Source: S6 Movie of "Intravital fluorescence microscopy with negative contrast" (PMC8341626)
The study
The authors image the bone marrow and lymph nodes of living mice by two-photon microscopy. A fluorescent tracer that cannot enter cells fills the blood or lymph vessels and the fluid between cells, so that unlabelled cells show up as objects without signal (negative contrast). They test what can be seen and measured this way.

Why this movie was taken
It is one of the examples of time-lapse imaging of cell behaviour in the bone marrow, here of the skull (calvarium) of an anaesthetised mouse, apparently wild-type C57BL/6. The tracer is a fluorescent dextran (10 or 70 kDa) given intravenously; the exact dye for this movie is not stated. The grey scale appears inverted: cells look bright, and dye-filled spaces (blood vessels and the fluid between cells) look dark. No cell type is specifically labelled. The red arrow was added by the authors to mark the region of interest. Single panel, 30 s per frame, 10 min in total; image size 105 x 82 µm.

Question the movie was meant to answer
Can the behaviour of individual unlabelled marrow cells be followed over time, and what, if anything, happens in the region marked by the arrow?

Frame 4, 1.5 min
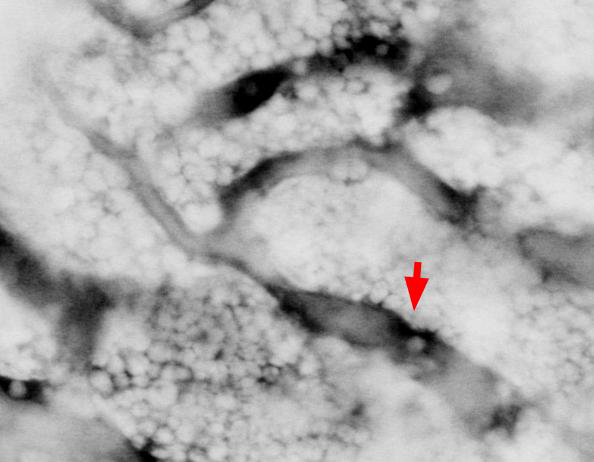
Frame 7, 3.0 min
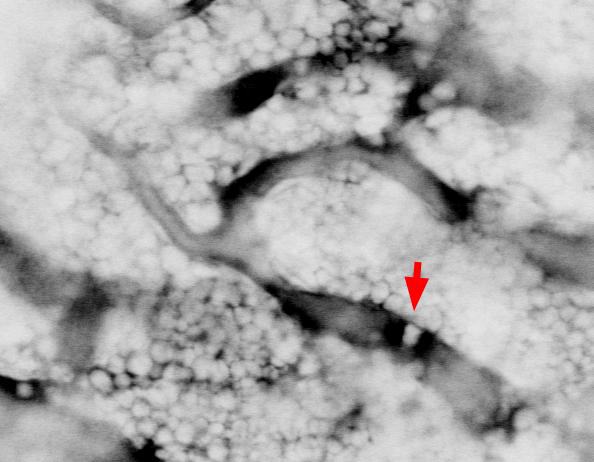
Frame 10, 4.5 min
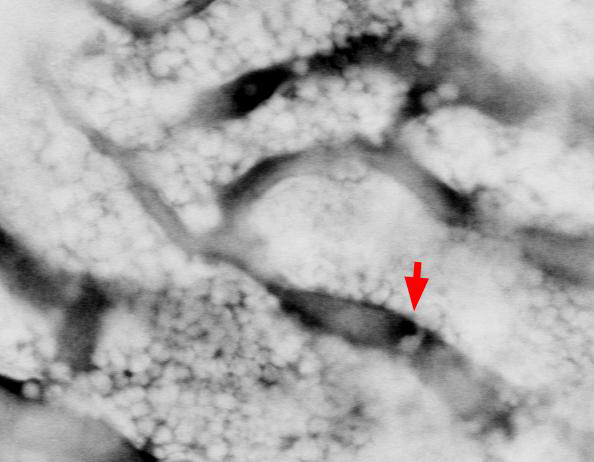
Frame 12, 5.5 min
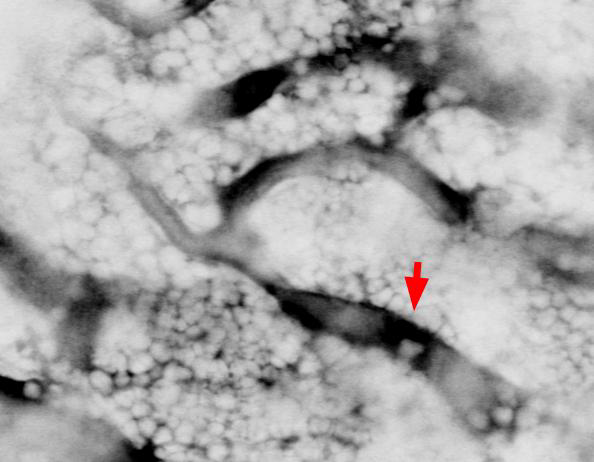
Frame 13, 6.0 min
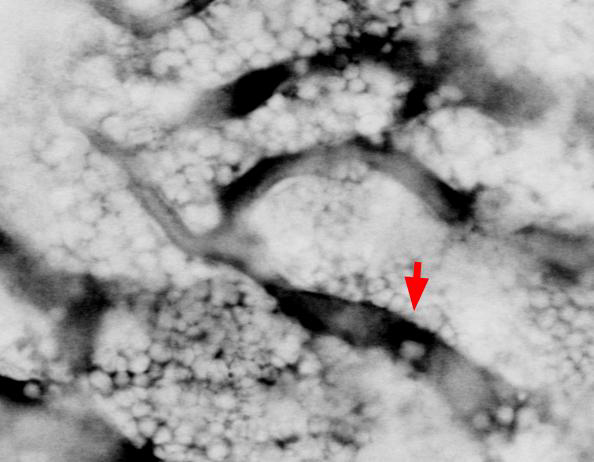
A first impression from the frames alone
A small body emerges from the cord side, draws out a tail, detaches and leaves: candidate intravasation of an unlabelled cell. Seen: a dextran-excluding body enlarges from the wall at 2.0-3.0 min. It becomes a teardrop with a thinning tail at 3.5-4.5 min and is separated from the wall by plasma at 5.0-5.5 min. It is gone by 7.0 min. Marrow outlines stay steady during growth (2.0-3.0 min) and loss (6.0-7.5 min). Established: newly made cells reach blood through sinusoidal endothelium. Inference: the order fits squeezing out head first and releasing the rear last, which would give a whole exit of about 5 min without any cell label. A luminal cell tethered to the wall remains possible, because small round bodies were already in the lumen here at 1.0-1.5 min.

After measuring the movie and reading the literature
A marrow cell slips into the blood
In one event in living mouse skull marrow, an unlabelled body about the size of its neighbours swells from a blood-vessel wall, draws out a tail and lets go within about four minutes, which is the cell exit the authors themselves published from this movie.

New blood cells must cross the wall of marrow sinusoids to reach the circulation (established). Whether this body crossed it cannot be settled here: no endothelium is labelled, there is one plane, and the cord behind the wall shows no cell-sized loss. At the exit site it brightens by 7-10 grey levels, with only a shallow loss beside it, although the same movie has patches that darken by 56-95.

What is seen is one event, and it is as the first reader described. The field is stable to 0.3 px. At 1.0-1.5 min, earlier than the reader's start, the wall under the arrow bulges 3-6 px into the lumen. From 2.0 to 3.0 min a body grows from it to 13.5, 20 and 23.5 px, as bright as packed marrow and brighter than the free bodies seen just before (183-187 against 112-119). At 3.5-4.0 min the contact narrows from about 25 px to 10 and 7 px, leaving a teardrop with a tail. By 5.0 min black plasma separates body and wall, and by 7.0 min the body is gone. Bulge to release takes about 4 min.

A bulge alone proves little: I counted 72 along the vessel walls. But only 2 of 72 grow from small to 12 px or more, last at least four frames and begin and end inside the movie: this one, and one on the opposite wall where the same body then lies. The sequence is therefore distinctive, and exit remains the best reading at about 68%. Against it, besides the cord test, the contact drifts about 13 px downstream, which suits a creeping luminal cell or uneven peeling. A luminal cell is about 20% likely, a detached megakaryocyte piece, known from labelled imaging, about 9%.

S5 holds one similar release, but its body is already in the lumen when first seen.

The source paper reports the event: the S6 legend calls it intravasation, and Fig 5c outlines the body in twelve panels matching frames 3-14. New here are only measurements of one event. The paper's scale is inconsistent: the Fig 5a bar implies a field about twice the caption's 105 µm, and marrow cells at the caption scale look small (3.3-3.9 µm against 5.3-5.8 µm in S5, rough segmentation). Sizes in µm should not be used to name the cell.

Verdict: a real event, correctly seen, already in the paper; the crossing itself is inferred.

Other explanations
1. Luminal cell that adheres, creeps along the wall and lets go: about 20%. For: free bodies in this lumen at 1.0-1.5 min and an elongated luminal body by the same wall for one frame at 8.5 min, the drifting contact, no cell-sized loss from the cord, and bulges common on walls generally (72). Against: graded growth from a bulge, and greater brightness than the free bodies, although focus could change that.
2. Piece of a larger cell, such as a megakaryocyte protrusion pinching off: about 9%. For: tail, detachment, no cell-sized vacancy; large detached protrusions are known (PMC6211653). Against: no large parent cell identified, and the body is the size of neighbouring cells.
3. A body passing through the focal plane, or drift: about 3%. Against: registration within 0.3 px and one continuous shape sequence. The dimming after frame 7 and the final loss at 7.0 min may still include a change of focus.

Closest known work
PMC8341626 (opened): the same event from the same movie with the same reading (Fig 5c). Left over here: only the measurements of bulge, base rate, contact width and drift, and the cord test, all n=1.
PMC6211653 (opened at selected passages): nearest other paper; megakaryocytes enter sinusoids as large protrusions that can detach, by intravital and electron microscopy. Same: marrow material entering a sinusoid and coming free. Differs: labelled megakaryocytes, parts of giant cells, z-stacks over 30 min.
PMC6581778 (abstract only): lymphocytes crossing high endothelial venules, not marrow exit.
PMC5481742 (abstract only): control of megakaryocyte crossing into sinusoids.

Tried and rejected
Stage drift or a splice (none). Blob detection of marrow cell size caught gaps and fragments; watershed was used, and its result depends on smoothing (S6 median 14-30 px over the settings tried), so it is a rough guide. Threshold segmentation of the body merges with the cord in frames 5-7, so wall iso-levels and wall-parallel profiles were used. Strip centroids near s=28 are biased by the arrow tip. My earlier use of the bulge as near-decisive evidence was withdrawn after the base-rate count (72 bulges). One recurring bulge site at another vessel junction was viewed and shows no released body. The cord-volume test was repeated at seven depths: no cell-sized loss, while the same movie has patches darkening by 56-95 levels, some of which may be vessel edges. S7-S9 were not opened: lymph node or 2 s flow.

